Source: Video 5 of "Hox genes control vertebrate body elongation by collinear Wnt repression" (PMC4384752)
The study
The authors electroporate genes into precursors of the paraxial mesoderm (the tissue that forms the somites) in chicken embryos cultured outside the egg, and film how the body axis forms. They test Hox genes and Pbx1, a possible Hox cofactor.

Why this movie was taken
It compares two embryos, ventral view, anterior up. Left: control (empty pBIC vector). Right: pBIC carrying Pbx1. Presomitic mesoderm (PSM) progenitors were electroporated at stage 5 HH; the vector is switched on by doxycycline, given from the 3-somite stage for 1 h before imaging. The caption gives the 5- to 9-somite stage. Purple is bright-field; green marks electroporated cells (pBIC contains Cherry, so green is probably a display colour). Wide-field microscopy, 10× objective, focal planes and fields merged, one frame every 6 min; the printed clock runs from 00:00 to 06:00 (h:min). Images were registered to the embryo. No scale bar.

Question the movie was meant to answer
Does extra Pbx1 in these cells alter how the body axis lengthens over this period, compared with the control?

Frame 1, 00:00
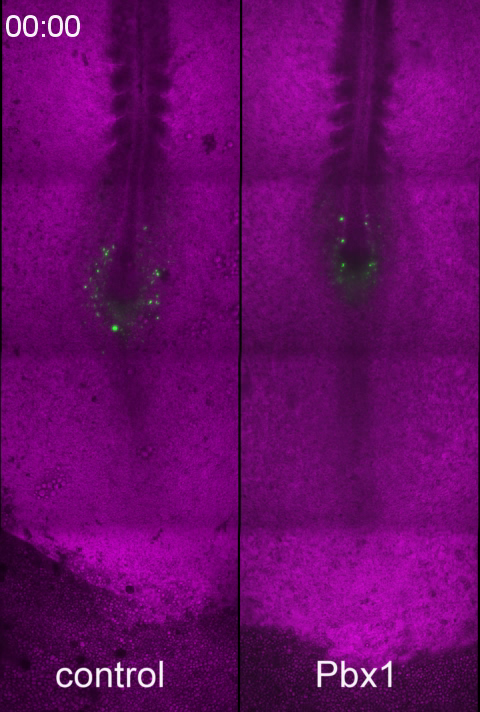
Each embryo is building its trunk from front to back. Somites have already budded off beside the neural tube and notochord, and about four pairs are clear in each view. Behind them lies unsegmented PSM, then the regressing node region and the remaining primitive streak, a faint midline band. The yolk-laden cells of the area opaca form the granular border behind the translucent area pellucida.

In chick embryos generally, PSM progenitors in the epiblast and anterior streak ingress and join the posterior PSM. This supply, together with cell movement within the PSM, helps drive the axis backward while somites form anteriorly. Posterior Hox genes are known to delay ingression and, later, slow elongation. If Pbx1 is a cofactor that limits such activity, adding it might change cell supply or elongation.

The vector is already on: Cherry-positive cells form a U around the axis end in both embryos, with scattered cells along both flanks and a diffuse patch at the midline, probably progenitors still in or near the streak. The control's cells are more numerous and spread wider; the Pbx1 group is sparser and narrower. With doxycycline given so recently, this may simply reflect uneven electroporation, so elongation must be judged from each embryo's own starting point.

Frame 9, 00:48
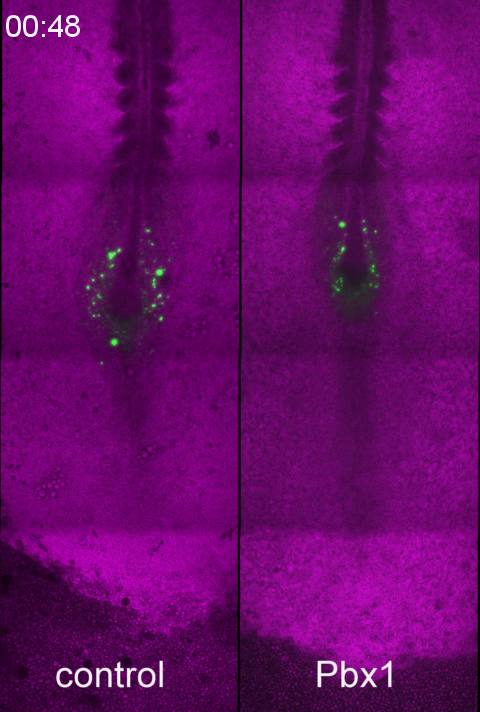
Both axes are lengthening, and Pbx1 cells show no slowing yet. The tail-end progenitor region moves back in each embryo by roughly two-thirds of a somite length or less. In the control, the brightest posterior cell and the faint midline patch move tailward, and in the Pbx1 embryo the dark node region and its labelled patch move back at least as far. The foremost labelled PSM cells shift much less, so the tissue between them and the axis end is stretching. That fits regression of the progenitor zone and continued supply of cells to the PSM, though ingression itself is not resolved here.

Cherry brightens smoothly in both groups and more cells become countable, especially along the Pbx1 flanks, where they now line up as two arms. This is probably reporter protein building up after doxycycline as well as cells entering the PSM, so a rising count cannot be read as ingression alone. Pbx1 protein has presumably had little time to act.

In the control, a new boundary is appearing behind the last clear somite pair, firmer on one side than the other. Its Pbx1 counterpart is at most a faint one-sided trace. In other chick embryos the first five somites take about 75 min each and later ones about 90 min (PMC11025740), so these segments were probably already under way when imaging began.

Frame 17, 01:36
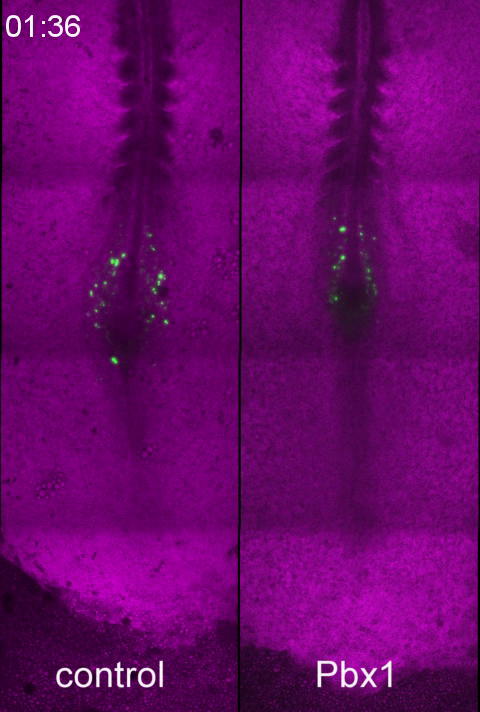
Both embryos keep elongating, and Pbx1 still shows no slowing: so far its node region has retreated at least as far as the control's axis end. In the control, the brightest posterior cell moves tailward with the axis end and pulls away from the labelled PSM behind the somites. By 01:36 it is no longer round but a tight doublet, perhaps a cell dividing or two overlapping cells parting. The foremost labelled cells in each embryo move back only slightly, so the posterior PSM and progenitor zone stretch most. In the Pbx1 embryo, the arms lengthen, probably through cell movement within the PSM plus new cell entry.

Cherry background drops in a single step, at 01:00 in the control and 01:18 in the Pbx1 embryo, while individual cells persist and keep brightening gradually before and after. This is probably a display change, so the control's lost midline haze is not evidence that progenitors ran out, whereas the gradual brightening still fits reporter build-up.

A new somite pair has now separated in the control, with its rear boundary visible on both sides. The matching boundary in the Pbx1 embryo is fainter but is emerging on both sides, so segmentation continues there too, perhaps slightly later.

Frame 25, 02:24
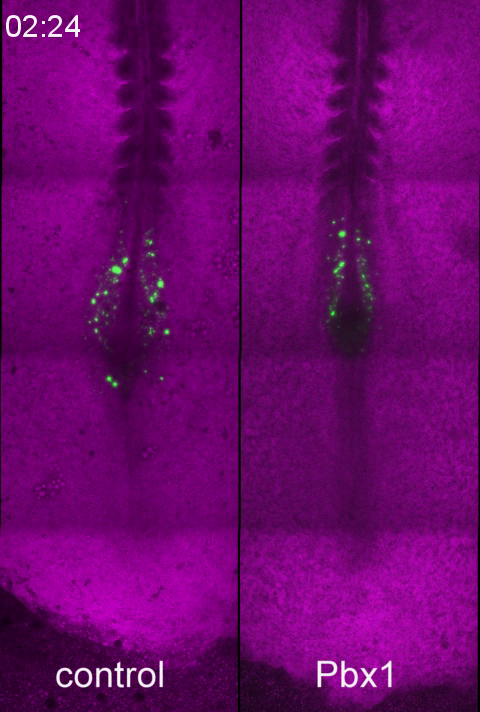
Both axes keep lengthening. The control's axis end moves faster than before and, by 02:24, has covered about the same total distance as the Pbx1 node region, so Pbx1 shows no net slowing. The foremost labelled PSM cells again shift less, so stretching remains concentrated posteriorly. In both, the area opaca border also moves tailward, so the area pellucida is lengthening behind the axis. The faint rear end of the Pbx1 streak shifts with it, so the axis is not simply advancing into fixed tissue.

In the control, the doublet at the axis end resolves into two neighbours by 01:42, and both continue tailward with the progenitor zone. This is probably a division whose daughters stay posterior, although two overlapping cells separating would look alike. On the opposite side of the axis end, a labelled cell that began close to the midline as a faint spot brightens and moves sideways away from the axis as well as tailward. That outward path is what a cell leaving the streak to join the mesoderm would take, but its depth cannot be seen. Cherry brightens in both embryos, so counts still cannot settle ingression.

The newest somite boundary sharpens in both embryos. The Pbx1 embryo has now also gained one pair since the start, and the next boundary is faintly emerging in each.

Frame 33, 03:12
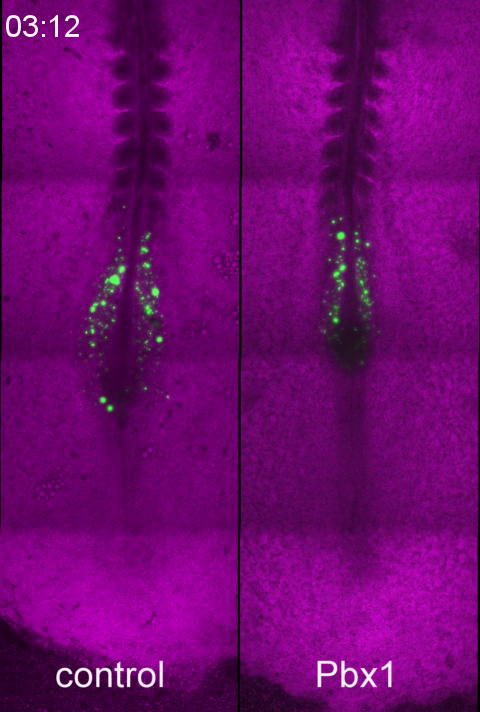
Both axes continue to lengthen, with the control now slightly ahead. Its two tail-end cells travel together with the progenitor zone. The Pbx1 node region and the faint labelled cells at its rear also retreat, apparently somewhat less, but its edge is diffuse, so this is only a hint of slowing.

Labelled cells are left behind according to position. Foremost PSM cells barely move, mid-flank cells shift modestly and tail-end cells most, giving graded stretching along the PSM. In the Pbx1 embryo, the bright cell beside the node no longer keeps pace and is being passed by the node, as expected if it has joined the PSM.

In the control, the labelled flanks also draw closer together while elongating. This probably reflects convergence of PSM tissue toward the axis; the Pbx1 arms, already narrow, draw in only slightly.

More faint Cherry cells appear around the Pbx1 node, but rising signal could explain them without new ingression. A second new somite pair has now separated in the control, with its rear boundary visible on both sides, and the matching boundary in the Pbx1 embryo is clear on one side and emerging on the other. Segmentation therefore runs at a similar pace in both.

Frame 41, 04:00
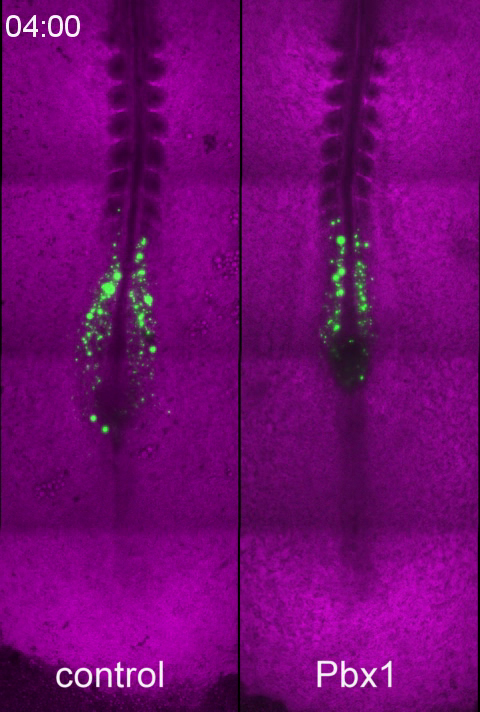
Both axes keep lengthening, and the control's lead persists. Its two tail-end cells again travel with the progenitor zone. The Pbx1 node region and the rearmost labelled cell near it retreat by about a quarter less than the control's axis end over this interval. The Pbx1 embryo is also slightly smaller, with somites about a tenth shorter from the start, so only part of this lag could be slowing. The end of the Pbx1 streak also moves back, so it still travels with the surrounding tissue.

Posterior stretching continues in both: foremost PSM cells barely move, and the Pbx1 node again outruns labelled cells beside it. The control's tail-end pair spreads apart, mostly sideways, as neighbours in a mixing or expanding tissue would. Its flanks shift together to one side with the bending axis, and labelled cells on opposite sides of the mid-flank still draw closer, so convergence continues as the PSM lengthens.

Discrete Cherry cells now show over the Pbx1 node and along the control's posterior flank. They could be late ingressing progenitors, but signal rises throughout. A third new boundary is now visible on both sides in the Pbx1 embryo and on at least one side in the control.

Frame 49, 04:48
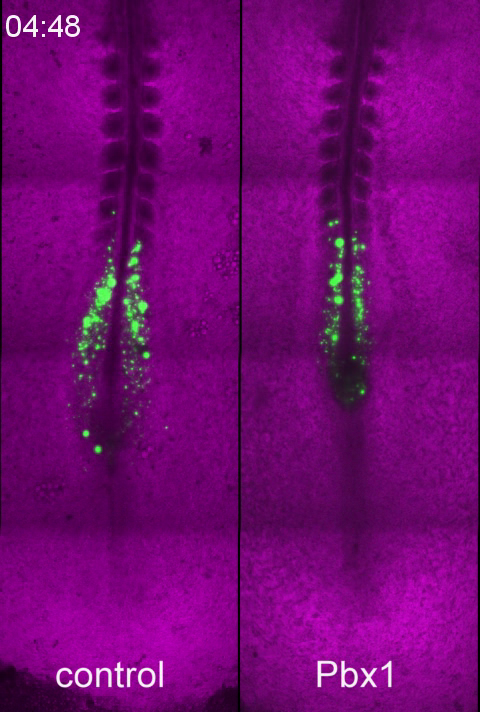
Both axes keep elongating, and the control keeps its lead. Its two tail-end cells travel back with the progenitor zone, the rear one faster, so the pair now separates along the axis, as expected in stretching tissue. The control's axis-end tissue slightly outruns the pair. The Pbx1 node region retreats about a quarter less than that tissue, although its rear edge keeps up with the labelled pair, so the size of the lag depends on the landmark and Pbx1 shows at most mild slowing.

The gradient along the PSM persists: foremost labelled cells barely move, mid-flank cells move modestly and tail-end cells most. A labelled cell near the rear of the Pbx1 node lags slightly behind its rear edge, perhaps because it is spreading within the zone or moving into PSM.

In the control, the third new boundary is now visible on both sides and its foremost labelled cell lies in or beside that segment, so segmentation is reaching the front of the labelled population. The Pbx1 somites also look crisper near its foremost labelled cells, where a fourth boundary is starting to show on one side. Cherry intensifies mainly in the control flanks, which still cannot be read as ingression.

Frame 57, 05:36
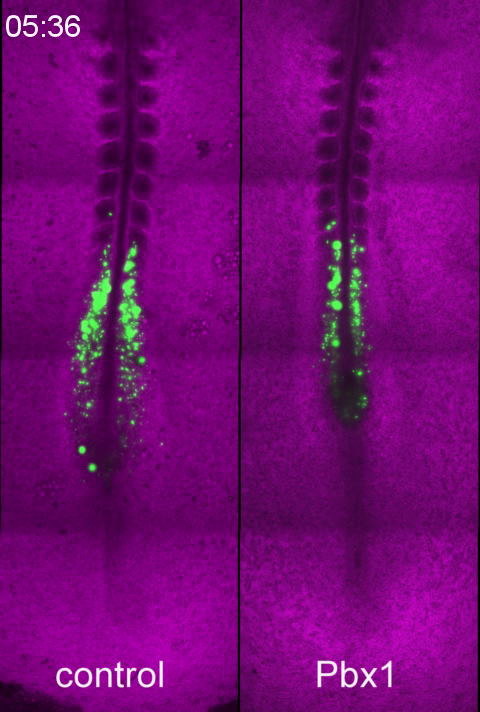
Both axes keep elongating, and the Pbx1 node region again retreats less than the control's axis end, now by about 30 percent. Other landmarks differ less: the control's tail-end pair, which does not separate much further, and the Pbx1 node's rear edge travel about as far as each other. A brighter Cherry cell beside the Pbx1 node falls behind that edge, so I would not use it alone as a measure of axis speed. The lag therefore fits mild slowing, but the Pbx1 embryo's smaller size could account for part of it.

A labelled cell that lay over the front of the Pbx1 node at the midline moves sideways into the flank as the node passes it. This looks like a cell leaving the midline for the PSM, although the frames do not show its depth.

Foremost labelled cells hardly move in either embryo and mid-flank cells shift modestly, so the posterior PSM continues to stretch. An isolated control cell lateral to the axis end moves tailward with the pair, suggesting that neighbouring tissue is carried along too.

The control's foremost labelled cell sits within a bounded segment, and a fourth new boundary is forming behind it. The fourth Pbx1 boundary is now faintly visible on both sides. Cherry strengthens along the control flanks, making cells merge visually, and their outer spread changes little here.

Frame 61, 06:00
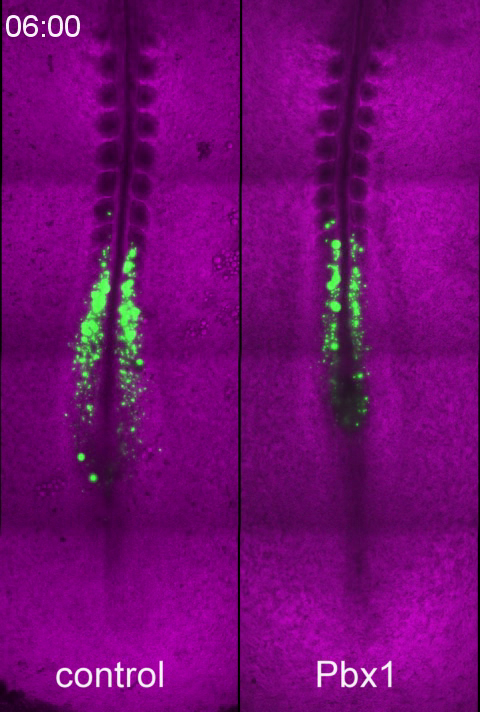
Both axes are still elongating as the recording ends, so Pbx1 has not arrested them. The control's tail-end pair moves back with its progenitor zone, the rear cell faster, so tissue between the two resumes stretching. The Pbx1 node again retreats somewhat less than the control's axis end. The brighter Cherry cell beside the node has become a small cluster, through division or through neighbours becoming detectable, so it no longer marks one position.

Foremost labelled cells stay put in both, so elongation remains mainly posterior. About eight somite pairs now precede the PSM in each view, against about four at the start. Four pairs in 6 h is one per 90 min, the usual rate for chick somites after the first five (PMC11025740), so Pbx1 has not changed the pace of segmentation.

Over the whole recording the Pbx1 node travels about a sixth less than the control's axis end. Measured from each embryo's somites the shortfall is under a tenth, and it almost vanishes when scaled to each embryo's own somite length. Extra Pbx1 in these cells therefore has at most a mild effect here, perhaps because Hox partners that slow ingression or elongation are limiting. One embryo per condition and the sparser Pbx1 labelling leave a mild effect possible.

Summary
The chick trunk is built by a posterior progenitor zone that feeds cells into the PSM while it moves tailward, as the front of the PSM divides into somites. At 00:00 Cherry-positive cells form a U around each axis end. Through 06:00 both axes lengthen: the control's axis end and the Pbx1 node retreat steadily, while the foremost labelled PSM cells barely move. Elongation therefore comes mainly from the posterior PSM and progenitor zone, with slight lengthening of the somites themselves, and the U becomes two long arms. Labelled cells on opposite flanks of the control draw together, clearly by 03:12 and on to about 04:48, suggesting convergence; the Pbx1 arms start narrower and also draw in. Somite pairs in view rise from about four to about eight in both embryos, one per 90 min, and by 04:48 segmentation reaches the control's foremost labelled cell. Cherry strengthens smoothly, probably partly through reporter build-up, apart from one abrupt display-like dimming in each embryo (01:00 in the control, 01:18 with Pbx1). Ingression, known from other work, is not resolved here.

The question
Extra Pbx1 does not visibly stop or clearly slow elongation. Comparing the same structure in both, the dark axis end or node region, the two have covered equal distances by 02:24. After that the Pbx1 node moves about a quarter less, ending about a sixth behind. The gap is smaller with other landmarks: about a tenth when the Pbx1 node's rear edge is set against the control's tail-end pair, and under a tenth when each axis end is measured from its own somites. The Pbx1 embryo's somites are about a tenth shorter from the start, and scaling to somite length almost removes the overall difference. Somite number keeps pace. The movie answers the question partly. It argues against a strong effect, but with one embryo per condition, sparser Pbx1 labelling and no direct measure of Pbx1 protein, a mild effect appearing after the first 2 h remains possible.

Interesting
1. The unsegmented region lengthens in both embryos by roughly a quarter or more (00:00 versus 06:00), so progenitor-zone regression outpaces segmentation at this stage. I am fairly confident of the direction, less of the size, because the first somite boundaries are blurred. Tracking the newest boundary and axis end in many embryos would test it.

2. The control's tail-end pair, probably sisters, stays close to the axis end from about 01:42 to 06:00 while other cells are left behind, although the axis end slowly gains on it. They may be long-lived progenitors, or simply cells carried by neighbouring tissue. Photoconversion, lineage tracing and Sox2/T staining would help.

3. At 06:00 several Cherry cells lie over the Pbx1 node, whereas the control's axis end has its pair and only faint other signal. Pbx1 could retain cells in the progenitor zone without slowing the axis, but uneven electroporation is at least as likely, and one node cell moves sideways into the flank between 04:48 and 05:36, so retention is not complete. Confidence is low. Co-electroporating a control-coloured reporter into the same embryo and sectioning to score epiblast versus PSM would test this.

